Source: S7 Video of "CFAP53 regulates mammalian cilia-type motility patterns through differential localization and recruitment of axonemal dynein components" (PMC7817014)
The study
The authors make mice lacking CFAP53, or lacking the outer dynein arm heavy chain DNAH9, and examine the structure, protein content and movement of cilia in different tissues (embryonic node, trachea, brain ventricles) and of sperm.

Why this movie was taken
It is the wild-type (Dnah9+/+) control for a matching movie of tracheal cilia from Dnah9 knockout mice. Trachea was collected into HEPES-buffered DMEM and ciliary motility was examined at 25°C with a high-speed CMOS camera. Single greyscale panel, apparently transmitted light; no fluorescent marker is mentioned. No labels, clock or scale bar appear in the frames seen. The caption says it was recorded at 200 frames per second (5 ms per frame) and plays at 20 frames per second, ten times slower than real time; the general methods instead give 500 frames per second for tracheal cilia, so the exact timing is somewhat unsure. The file has 100 frames.

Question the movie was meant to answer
Do tracheal cilia of a Dnah9+/+ mouse move, and if so, with what waveform, extent and frequency?

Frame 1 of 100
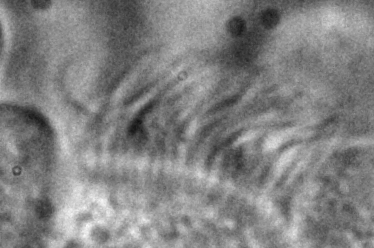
Multiciliated cells of the mouse tracheal lining are seen here in profile, their motile cilia projecting from the apical surface into the medium. The pale, faintly striated band at the cilia's roots is probably the apical zone where basal bodies anchor them. From other work, each cilium contains a 9+2 axoneme: dyneins on one doublet microtubule use ATP to walk along its neighbour, and because the doublets are tethered, sliding becomes bending. Outer arms mainly supply power and set beat frequency, while inner arms largely shape the bend. A fast, fairly straight effective stroke and a slower, curled recovery stroke together push fluid and mucus one way.

This Dnah9+/+ tissue retains DNAH9, an outer-arm heavy chain that in human airway cilia is concentrated distally, alongside DNAH5. Its beat is therefore the reference for judging what is lost in the knockout.

At this instant most cilia arch toward the same side, rising from their bases and leaning over the neighbouring surface, which suggests shared orientation and neighbours at similar phases. One shaft at the cell's edge instead curls the other way, over an adjacent rounded cell, so not all are in phase. Those nearer the downslope of the cell look more flattened, perhaps at a different phase. A single frame cannot distinguish effective from recovery stroke, or prove beating at all; the next frames must.

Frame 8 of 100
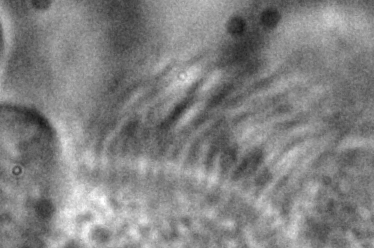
The cilia are actively beating: over seven frame intervals (about 35 ms at 200 frames per second, 14 ms at 500) their shafts change curvature and position while the apical band and the rounded neighbouring cell stay put. This rules out tissue drift and suggests dynein-driven bending.

At the cell's edge beside that rounded neighbour, the shaft curled the opposite way fades by frame 4 and is gone by frame 5. Over the same frames the lower shafts there swing from leaning toward the neighbour to leaning away, and long, smooth arches form by frames 5 to 6. The curled shaft probably swept over to join them, though it could have left the focal plane; such a quick, smooth swing would suit an effective stroke.

Mid-cell shafts regroup into straighter, parallel distal segments, while downslope bases, which leaned about 35 degrees away from the neighbour at frames 5 to 6, have begun to steepen by frame 8. Such staggered shapes fit bends travelling along axonemes with phase offsets between neighbours. No complete reversal of the tuft is visible yet, so neither frequency nor stroke direction can be read.

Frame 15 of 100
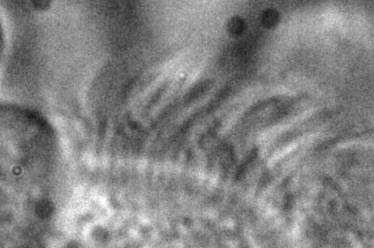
The cilia at mid-cell and downslope swing their lower shafts back, the clearest change of this interval. Bases that leaned about 20 degrees away from the rounded neighbour at frame 8 stand close to upright by frame 15, while their outer parts still arch away. A return led from the base suggests that dyneins reverse the proximal bend first, as at the start of a recovery stroke.

At the cell's edge, lower shafts keep leaning away until about frame 12, then tip toward the neighbour, and a shaft bent over it, faint just after frame 8, is clearer from frame 13. It cannot be shown to be the cilium seen at frame 1, and the bases have not repeated their forward lean, so this recurrence is not a measured beat and no frequency follows from it.

Cilia over mid-cell hold nearly straight, parallel distal segments for several frames, which blur by frame 15. On the downslope, ragged shafts become broad, smooth arches whose pattern shifts back toward mid-cell. Neighbours therefore occupy different phases, probably because dynein activity switches between doublet sets at staggered times; hydrodynamic coupling may help set those offsets. Stroke direction remains unresolved.

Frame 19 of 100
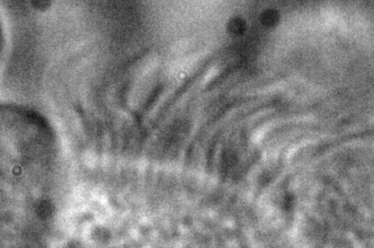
The cilia re-form their bends with base and tip out of step. At the downslope end of the cell, kinked proximal segments straighten by frames 18 to 19 into nearly upright shafts that lean only slightly away from the rounded neighbour, while their outer parts still arch far over. Just beyond them, straight slanting shafts become arches with a tight bend and flattened ends. Upright bases beneath trailing tips fit a recovery stroke, in which inner arms probably help set the curvature. That would make the effective stroke run away from the rounded neighbour, though overlapping cilia at different phases could mimic this. The small forward rocking of the bases, about 20 degrees, interrupts their return rather than matching the wider lean of the first frames.

At the opposite edge, the curved shaft is clearest at frame 16 and fades by 18 to 19, while faint arcs spread toward the neighbour and the lower shafts go on leaning that way. This shaft has therefore probably joined them or left the focal plane, rather than swept into the tuft. No part of the cell has yet been seen to finish a full cycle.

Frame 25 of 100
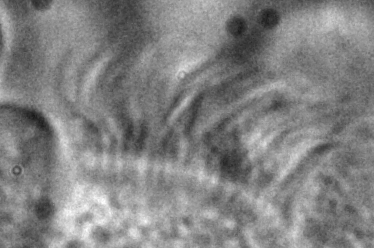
The cilia beside the rounded neighbour now swing back toward it, the clearest reversal so far. Their short, upright lower shafts at frames 19 to 21 become long S-shaped shafts by frames 22 to 24, leaning toward the neighbour low down while their outer parts still curve the other way. A base that reverses before its tip fits a dynein-driven bend travelling outward during recovery, strengthening my proposal that the effective stroke runs away from the neighbour.

Mid-cell shafts straighten from the base to a sharp, high knee at frame 23, then give way to oblique segments by frame 25, by which time bases just downslope of them tilt back toward the neighbour. The farthest downslope arches straighten into slanting shafts, so neighbours remain out of phase.

The edge shaft's return by frames 24 to 25 favours in-plane swinging over focus loss. The edge cilia swept away from the neighbour near frame 5 and have not done so again, so one beat there takes at least 20 frames: below 10 Hz at 200 frames per second, or below 25 Hz at 500.

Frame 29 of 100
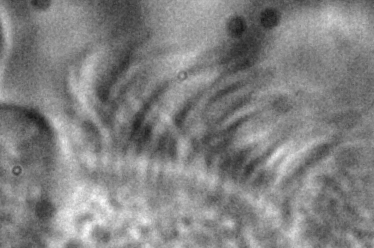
The cilia beside the rounded neighbour continue the recovery-like swing. Their lower shafts tilt toward the neighbour while their outer parts still lean away, so by frames 28 to 29 each is folded at a distinct knee. Just inside them, an indistinct arch sharpens into a hooked shaft by frame 28, and its knee shifts toward the neighbour by frame 29. Mid-cell shafts go from smooth slanting arches to a sharp elbow over an oppositely tilted base at frame 28. Such folding probably reflects dyneins bending the base one way before the distal axoneme follows; it would keep the tip from driving fluid backward.

Downslope cilia have meanwhile moved on. Their lower shafts swing about 30 degrees away from the neighbour between frames 25 and 29, ending as parallel slanting shafts, probably the start of an effective stroke. Folded and forward-slanting cilia thus coexist on one cell, as expected of a phase lag like that in a metachronal wave, although overlap could exaggerate it.

A low shaft angled toward the neighbour, clear at frame 26, sinks and fades by 29, so focal loss cannot be excluded, and no firmer period emerges.

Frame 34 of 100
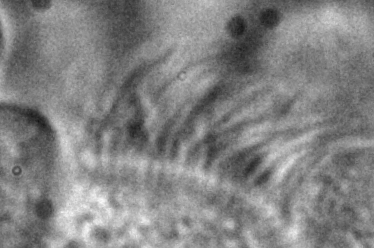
The cilia beside the rounded neighbour appear to finish recovery and turn into the effective stroke. At frame 30 their outer parts fan upright and toward the neighbour, so the bend has probably reached the tips. They lose contrast at frame 31, short oblique segments appear by 32, and by 34 a long smooth arch leans away from the neighbour. That handover takes only three or four frames, as expected when outer-arm dyneins power the axoneme against the fluid. Overlap prevents proof that one cilium made the whole swing, and the lowest edge shafts are only starting to follow.

Mid-cell knees and tangled elbows give way to parallel shafts whose bases have swung about 35 degrees, from tilting slightly back at frame 29 to slanting away by 33. Downslope arches, which switched first, flatten further. Forward lean therefore spreads from the downslope end toward the neighbour, against the proposed effective stroke.

Mid-cell bases last took up this forward lean near frame 4, about 28 to 30 frames ago. One full beat is thus probably near 30 frames: roughly 7 Hz at 200 frames per second, or 17 Hz at 500.

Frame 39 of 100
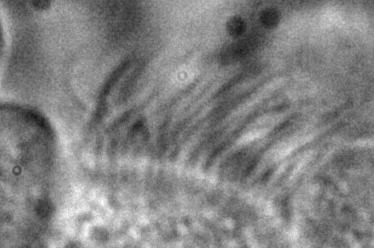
The cilia beside the rounded neighbour carry the effective stroke out to the cell's edge. The long arch of frame 34 breaks up among crossing shafts by frames 35 to 38, and the lower shafts near the edge then swing from almost upright at frame 36 to slant about 30 degrees away from the neighbour by 39, beneath a dark, steep arch that leans the same way. A fast, smooth swing suits outer-arm power. One outermost shaft behaves differently: from frames 38 to 39 a faint curve opens over the neighbour, so that cilium is probably still late in recovery, perhaps at another depth.

Mid-cell, straight distal shafts shorten to one oblique segment at frames 36 to 37, then spread into many parallel slanting shafts. Downslope, the flattened arches hold their forward lean until about frame 38 before starting to straighten and lift. Forward lean has therefore reached downslope, mid-cell and edge in that order, over roughly ten frames.

Edge bases last swung away near frames 3 to 5, so this is about 34 to 36 frames later; with mid-cell's 30, a beat of 30 to 36 frames seems likely, about 6 to 7 Hz at 200 frames per second or 14 to 17 at 500.

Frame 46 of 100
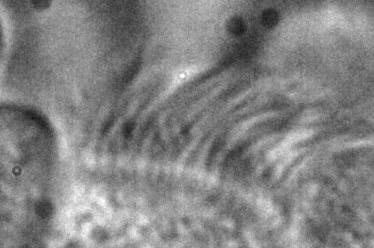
The outermost cilium beside the rounded neighbour completes its recovery and sweeps away. A faint outer shaft curls toward the neighbour through frame 41 while the steep arch breaks up, so its bend has probably reached the tip; by frame 43 the curl is gone and a long, smooth arch leans away. That changeover takes about two frames, again fast, as expected when outer arms drive the stroke. From frames 44 to 46 the arch becomes S-shaped, its outer part turning upright, perhaps as the next bend travels out, although another cilium may overlap it.

Mid-cell, straight slanting shafts become arches by frame 43, and some fold at a low elbow by 45. The farthest downslope bases stand up, from nearly 40 degrees of forward lean at frame 38 to about 10 by 44, while those closer to mid-cell keep leaning away. Recovery therefore seems to begin at the downslope end, and phases remain staggered.

The outer curl was last lost at frames 4 to 5, 38 frames ago. That is slower than my mid-cell estimate and suggests about 5 Hz at 200 frames per second, or 13 Hz at 500, for this cilium.

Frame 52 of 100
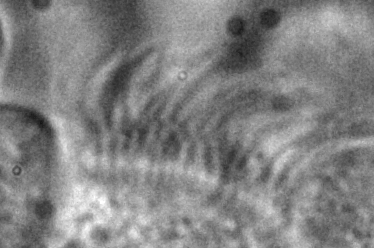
The cilia make another recovery-like return, again led from the base. Beside the rounded neighbour, lower shafts still slanting away at frame 46 are steeper by frames 48 to 49, while faint outer arcs appear closer to the neighbour. By frame 52 these give way to a steep, high arch that bulges toward the neighbour while its tip still curves away. This fits dyneins bending the proximal axoneme first, with the outer part following.

Mid-cell bases follow closely: they are still oblique at frames 49 to 50 and become short and nearly upright by 51 to 52, beneath distal parts that remain arched away. The farthest downslope bases had stood up several frames earlier, so recovery did not sweep along the cell as one simple gradient, although overlapping cilia prevent following single shafts throughout.

Edge bases last tipped back at frames 13 to 16, about 34 frames before they do so here. That favours a beat of 30 to 38 frames, about 5 to 7 Hz at 200 frames per second or 13 to 17 Hz at 500, with edge and mid-cell cilia sharing roughly one rhythm.

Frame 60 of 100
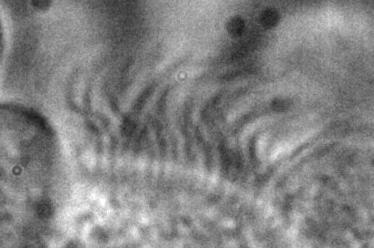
The cilia across most of the cell are now in recovery and carry the bend outward. Beside the rounded neighbour, the steep arch of frame 52 fades, low shafts tilt toward the neighbour by frames 56 to 57, and by frame 60 their outer parts curl upright or toward it. Mid-cell, smooth arches acquire backward-tilted bases and sharp elbows by frames 55 to 57, which rise and round off by 60. Farther downslope, a tight low hook appears only at 59 to 60. Higher bends mark cilia further through recovery, so by elbow height those near the neighbour lead. Mid-cell and downslope bases, however, all reach their deepest backward tilt within frames 57 to 60, so this return is too nearly simultaneous to give a wave direction.

Bases take about eight to ten frames to go from forward slant to deepest tilt, against about four for the edge cilia's forward swing at frames 36 to 40. The mid-cell elbows resemble those near frame 27 and the edge curl that of frame 30, one cycle earlier. A beat therefore lasts about 30 to 32 frames here: 6 to 7 Hz at 200 frames per second, or about 16 at 500.

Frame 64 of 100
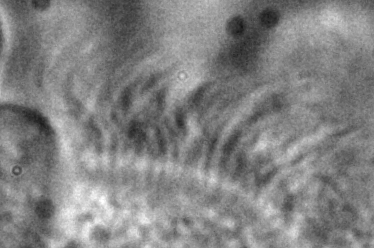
The cilia beside the rounded neighbour complete the outward run of their recovery bend: their outer parts curl toward it at frame 61, then open into long shafts reaching farther over it by 62 to 63. Such reach would give the next stroke a wide arc. They lose contrast at 64, perhaps as that stroke begins, but no arch leaning away has formed yet. Mid-cell, bases still tilt toward the neighbour while elbows rise and sharpen, so the same bend is probably travelling there slightly later.

Farther downslope, the tight hook opens by 61 to 62. Nearby bases turn upright, then tilt away as nearly straight slanting shafts by 63 to 64, probably a base-led switch toward the effective stroke. These cilia switch before the edge has clearly done so, as they did near frames 26 to 29, so the forward stroke again seems to start at the downslope end.

The long edge reach was last seen at frames 26 to 30, about 34 frames ago, and the downslope switch about 36 frames ago. Both fit a beat in the low to mid thirties of frames, near 6 Hz at 200 frames per second or 15 Hz at 500.

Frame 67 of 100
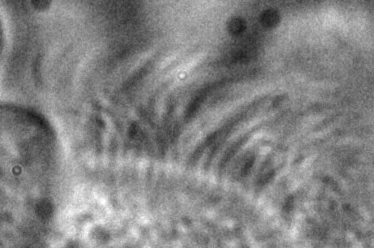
The cilia are now switching from recovery into the effective stroke one after another, starting downslope. There, slanting shafts bend into parallel arches leaning away from the rounded neighbour. The boundary between these and the upright or backward-tilted shafts moves toward mid-cell each frame. The backward-tilted base below the sharp mid-cell elbow persists through frame 66, then is replaced at 67 by long, smooth forward arches, a quick change expected when outer arms drive the stroke.

Near the neighbour, the far-reaching shafts fade by 66, but the lower shafts there are still upright or tilted back, so their stroke has not clearly begun. The switch spreads against the proposed effective stroke, as it did at frames 26 to 40: an antiplectic order, perhaps set by hydrodynamic coupling. Antiplectic waves are the usual textbook picture for airways, although measurements on tracheae of six species found mainly symplectic ones (PMC8827335), so one cell settles little.

The previous forward switch began at frames 26 to 32 in these regions, so the beat here is about 31 to 38 frames, roughly 5 to 6.5 Hz at 200 frames per second or 13 to 16 at 500.

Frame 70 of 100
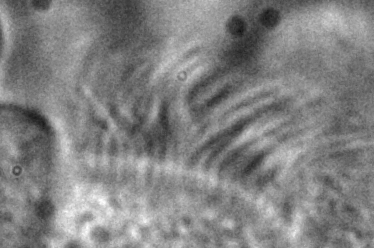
The cilia stay divided: those downslope are well into the effective stroke, while those toward the rounded neighbour are still late in recovery. Downslope, the tight arches open over these three frames into flatter, straighter, nearly parallel shafts with faint ends extending away from the neighbour; their bases lean about 45 degrees away. They are probably late in the stroke.

At the mid-cell border of this group, shafts form C-shaped bends by frames 69 to 70. Their lower parts tilt toward the neighbour beneath outer parts that still lean away. These are probably cilia whose recovery bend has travelled high along the axoneme and which have yet to switch, overlapping the forward arches beside them, though a single shaft cannot be followed through.

Beside the neighbour, lower shafts tilt further toward it, to about 30 degrees by frame 70, and a long shaft leaning that way is distinct. These edge cilia have therefore not begun their effective stroke and seem to be finishing a deep back-swing. The forward-leaning region has stopped advancing for the moment, so the spread toward the neighbour is stepwise rather than smooth. No new period can be read.

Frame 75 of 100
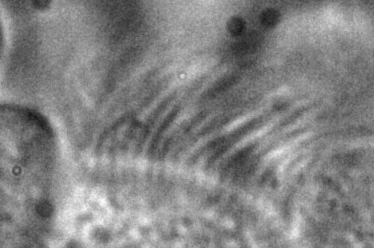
The cilia at mid-cell and the edge now make their effective stroke. The C-shaped bends open and are lost by frames 72 to 73, while dark, upright lower shafts tilt away from the rounded neighbour. At frame 74 one forms a long, smooth arch running from base to outer part, and by 75 several parallel arches follow it. This sweep takes two to three frames, consistent with outer-arm dyneins supplying power.

Beside the neighbour, the long shaft leaning toward it fades by 73, and a low arch leaning away appears by 74, sharply kinked, perhaps where two cilia cross. The lower shafts there swing through about 60 degrees in four frames, from 30 toward the neighbour at frame 71 to 30 away by 75. Forward lean has thus spread from downslope near frame 64, through mid-cell, to the edge by about 73, which modestly supports the antiplectic reading.

Downslope shafts stay slanted forward and only straighten, having held that lean since about frame 66. In other airway cilia, a pause follows the effective stroke; these may be in one.

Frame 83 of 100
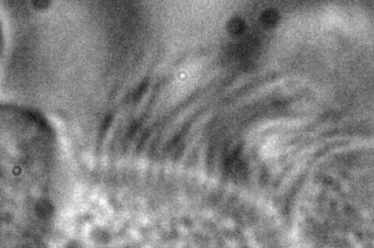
The cilia pass from the end of the effective stroke into recovery, with the downslope end leading. By frame 76 nearly all mid-cell and downslope shafts lie parallel, slanting away from the rounded neighbour. The downslope group holds that slant to about frame 78, roughly twelve frames in all, which supports the pause I proposed. Its lower shafts then curve by 79 to 80 and stand almost upright by 82 to 83, folded under outer parts that still point away. Dyneins are probably bending the proximal axoneme first. Mid-cell bases steepen less and later, so recovery also seems to spread toward the neighbour, modestly supporting the antiplectic reading. This gradual re-erection takes about four or five frames and is unfinished, against two to three for the sweep.

Beside the neighbour, faint outer shafts curl over it at 78 to 80 and vanish by 82, while steeper shafts lengthen near the edge. Some cilia there were therefore out of step with the stroke at frame 74. The same sort of curl vanished by frame 43, about 39 frames ago, so these outer cilia beat near 5 Hz at 200 frames per second or 13 Hz at 500, if equivalent.

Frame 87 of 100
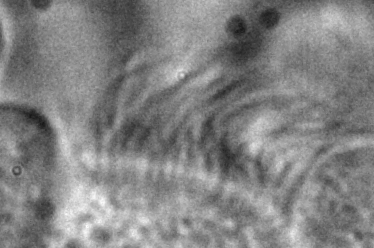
The cilia carry on with recovery, and no effective sweep interrupts it. Downslope, upright lower shafts under flattened outer parts become steep arches with a tight bend by frames 85 to 86. By 87 some bases tilt toward the rounded neighbour, forming C-shaped folds while their distal parts still point away. Dyneins have probably reversed the proximal bend there first. Mid-cell bases shorten into nearly upright segments by 86 to 87, beneath shafts that remain slanted.

Beside the neighbour, separate segments become one smooth arch at frame 84, which then steepens from its base as its bend rises toward the tip. That base-to-tip progression fits a propagating recovery bend. Because these edge shafts look at least as upright as mid-cell ones, the delay is not a simple gradient from downslope, which weakens the antiplectic reading.

The high edge arch resembles that of frame 52, about 34 frames earlier, with one effective sweep between. That again makes the beat roughly 34 frames: about 6 Hz at 200 frames per second, or 15 at 500.

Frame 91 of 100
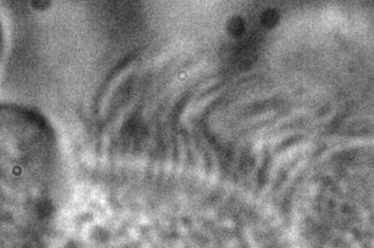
The cilia are deep in recovery: the proximal bend spreads into mid-cell and moves outward along the axonemes. The upright mid-cell bases of frame 87 tilt toward the rounded neighbour by 89, and by 90 to 91 sharp, nested elbows join them to outer parts still pointing away. Dyneins have probably reversed the lower axoneme while the distal bend persists, keeping tips folded on the return. Farther downslope, the flatter shafts become a series of shorter, steeper arches, an earlier-looking recovery shape.

Beside the neighbour, the arch bulges farthest toward it at 89, fades at 90, then reappears as a sharp, high curve whose tip still leans away. Its bends sit higher than mid-cell ones, yet the lowest shafts there still lean away at 91 while downslope and mid-cell bases have already tilted back. Recovery of the bases thus reaches this edge last, even if bend height alone leaves wave direction uncertain.

Mid-cell bases were last tilted back this deeply at frames 57 to 60, with one convincing sweep between. A beat of about 31 to 33 frames fits, near 6 Hz at 200 frames per second or 16 at 500.

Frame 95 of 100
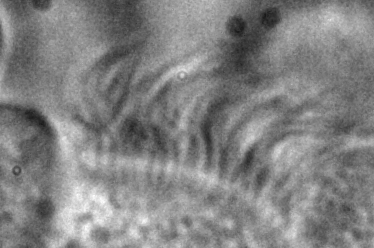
The cilia at the border between mid-cell and downslope are unfolding at the end of recovery, and their bases appear to be turning toward the effective stroke. The backward-tilted lower shafts persist through frame 92, then the sharp elbows blur at 93. By 94 to 95 a dark lower shaft stands nearly upright beneath a smoother, higher arch that still leans away from the rounded neighbour. Dyneins have probably switched to the opposing doublets near the base, cancelling the proximal bend before power is delivered. No full sweep is visible yet.

Just downslope, broad smooth arches over forward-slanting bases replace tighter ones and extend toward mid-cell, as in frames 64 to 67, which again modestly favours antiplectic spread.

Beside the neighbour, the high arch breaks up at 92. A low shaft then tilts toward it, crossing others that slant away; the edge bases as a group have now tipped back, about 30 degrees or more since frame 91, so they are entering the recovery that downslope cilia are leaving.

Folds opened in the same place at frames 61 to 64, about 32 frames earlier, supporting roughly 6 Hz at 200 frames per second, or 16 at 500.

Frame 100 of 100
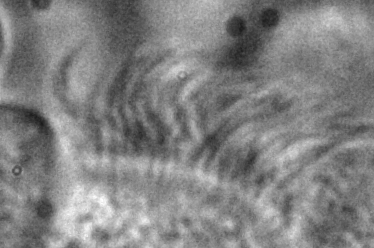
The cilia end the movie split between strokes, with a sharp boundary at mid-cell. On its downslope side, the shaft that stood upright at frame 95 and its neighbours tilt away from the rounded neighbour by 98 to 100, while the farthest arches flatten into long, reaching shafts: an effective stroke, probably powered by outer arms. On the other side, lower shafts tilt back beneath an elbow that sharpens at 96 to 97, and by 100 several such folds lie in parallel. Cilia at the edge bulge over the neighbour from 97, late in recovery.

This division repeats that of frames 66 to 67, about 33 frames earlier. The boundary moves only slightly here, but forward lean has again started downslope. Long edge reaches recur near frames 26 to 30, 61 to 63 and 97 to 100, about 36 frames apart; the outer curls seen between them probably belong to other cilia roughly half a beat out of step. The beat is therefore about 31 to 38 frames, 5 to 6.5 Hz at 200 frames per second or 13 to 16 at 500. Overall, these Dnah9+/+ cilia beat continuously with wide, asymmetric, base-led bending; what DNAH9 itself contributes requires the knockout movie.

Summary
A multiciliated tracheal cell beats its cilia continuously through about three beats in 100 frames, about 0.5 s at 200 frames per second or 0.2 s at 500. In each cilium, axonemal dyneins use ATP to slide doublet microtubules, and tethering turns sliding into bending (known from other work). The apical surface stays still while shafts swing, so the movement is ciliary rather than tissue drift.

In the probable recovery stroke, the lower shaft tilts back toward the rounded neighbour while the outer part still leans away, making a fold that moves outward (frames 22–30, 50–63, 83–95). The probable effective stroke sweeps away from the neighbour as a longer, smoother arch (28–40, 63–75, starting again at 95–100). Lower shafts swing forward in about four to eight frames, hold that lean for roughly twelve on the downslope, and return over about eight to twelve. Each forward sweep starts downslope and reaches the edge beside the neighbour about ten frames later, an order opposite to the proposed effective stroke. That modestly favours an antiplectic wave, but one cell and two complete passes are weak evidence, and tracheae of six other species showed mainly symplectic waves (PMC8827335).

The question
Yes, Dnah9+/+ tracheal cilia move; frames 1, 29, 60, 75 and 100 show this clearly. The waveform is answered fairly well: wide, asymmetric, base-led bending, with folded returns (29, 60, 91) and smooth forward arches (43, 75). Extent is answered partly: over most of the cell the lower shafts change direction by about 30 to 55 degrees between back-tilt and forward lean, up to about 60 in one sweep at the edge, but without a scale bar or traced single cilia I cannot give a tip amplitude. Frequency in frames is answered: the same postures return after about 31 to 38 frames across the cell. In hertz it depends on the frame rate: 5–6.5 Hz at 200 frames per second or 13–16 Hz at 500. Mouse tracheal cilia were measured elsewhere at 12.6 Hz at 22–24°C (PMC4199259), closer to the higher figure, but that does not decide the rate. Stroke direction is inferred from shape, since no fluid flow was measured. In the matching knockout movie the cilia also beat, repeating about every 31 frames, so one clip of each shows no obvious loss of frequency; waveform and extent still need a matched comparison.

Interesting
1. Cilia on one cell split into opposite strokes across a narrow boundary (frames 67, 100), about one beat apart and at a similar place. This could reflect hydrodynamic coupling or differing basal-body orientation. The phase difference is fairly certain, its cause unknown. Phase maps at several viscosities, followed by electron microscopy of basal feet, could separate these.

2. Shafts near the rounded neighbour curl over it in two interleaved series (1–3, 39–41, 78–80; and 26–30, 61–63, 97–100), each repeating every 36 to 39 frames. They are probably different cilia about half a beat apart, perhaps at different depths or on another cell, and the neighbour may alter local flow. Confidence is moderate for the timing and low for the cause, because cilia overlap and leave focus. Sparsely labelled cilia at edges with and without such a neighbour would test it.

3. Downslope cilia hold a forward slant after the sweep in two cycles (about 29–40 and 66–79). Such a pause could tune beat frequency, perhaps through dynein regulation or ATP supply. Confidence is moderate that the lower shafts hold, low for any mechanism. Longer recordings with a verified frame rate, tracing single cilia while varying ATP in permeabilised cells, could test it.

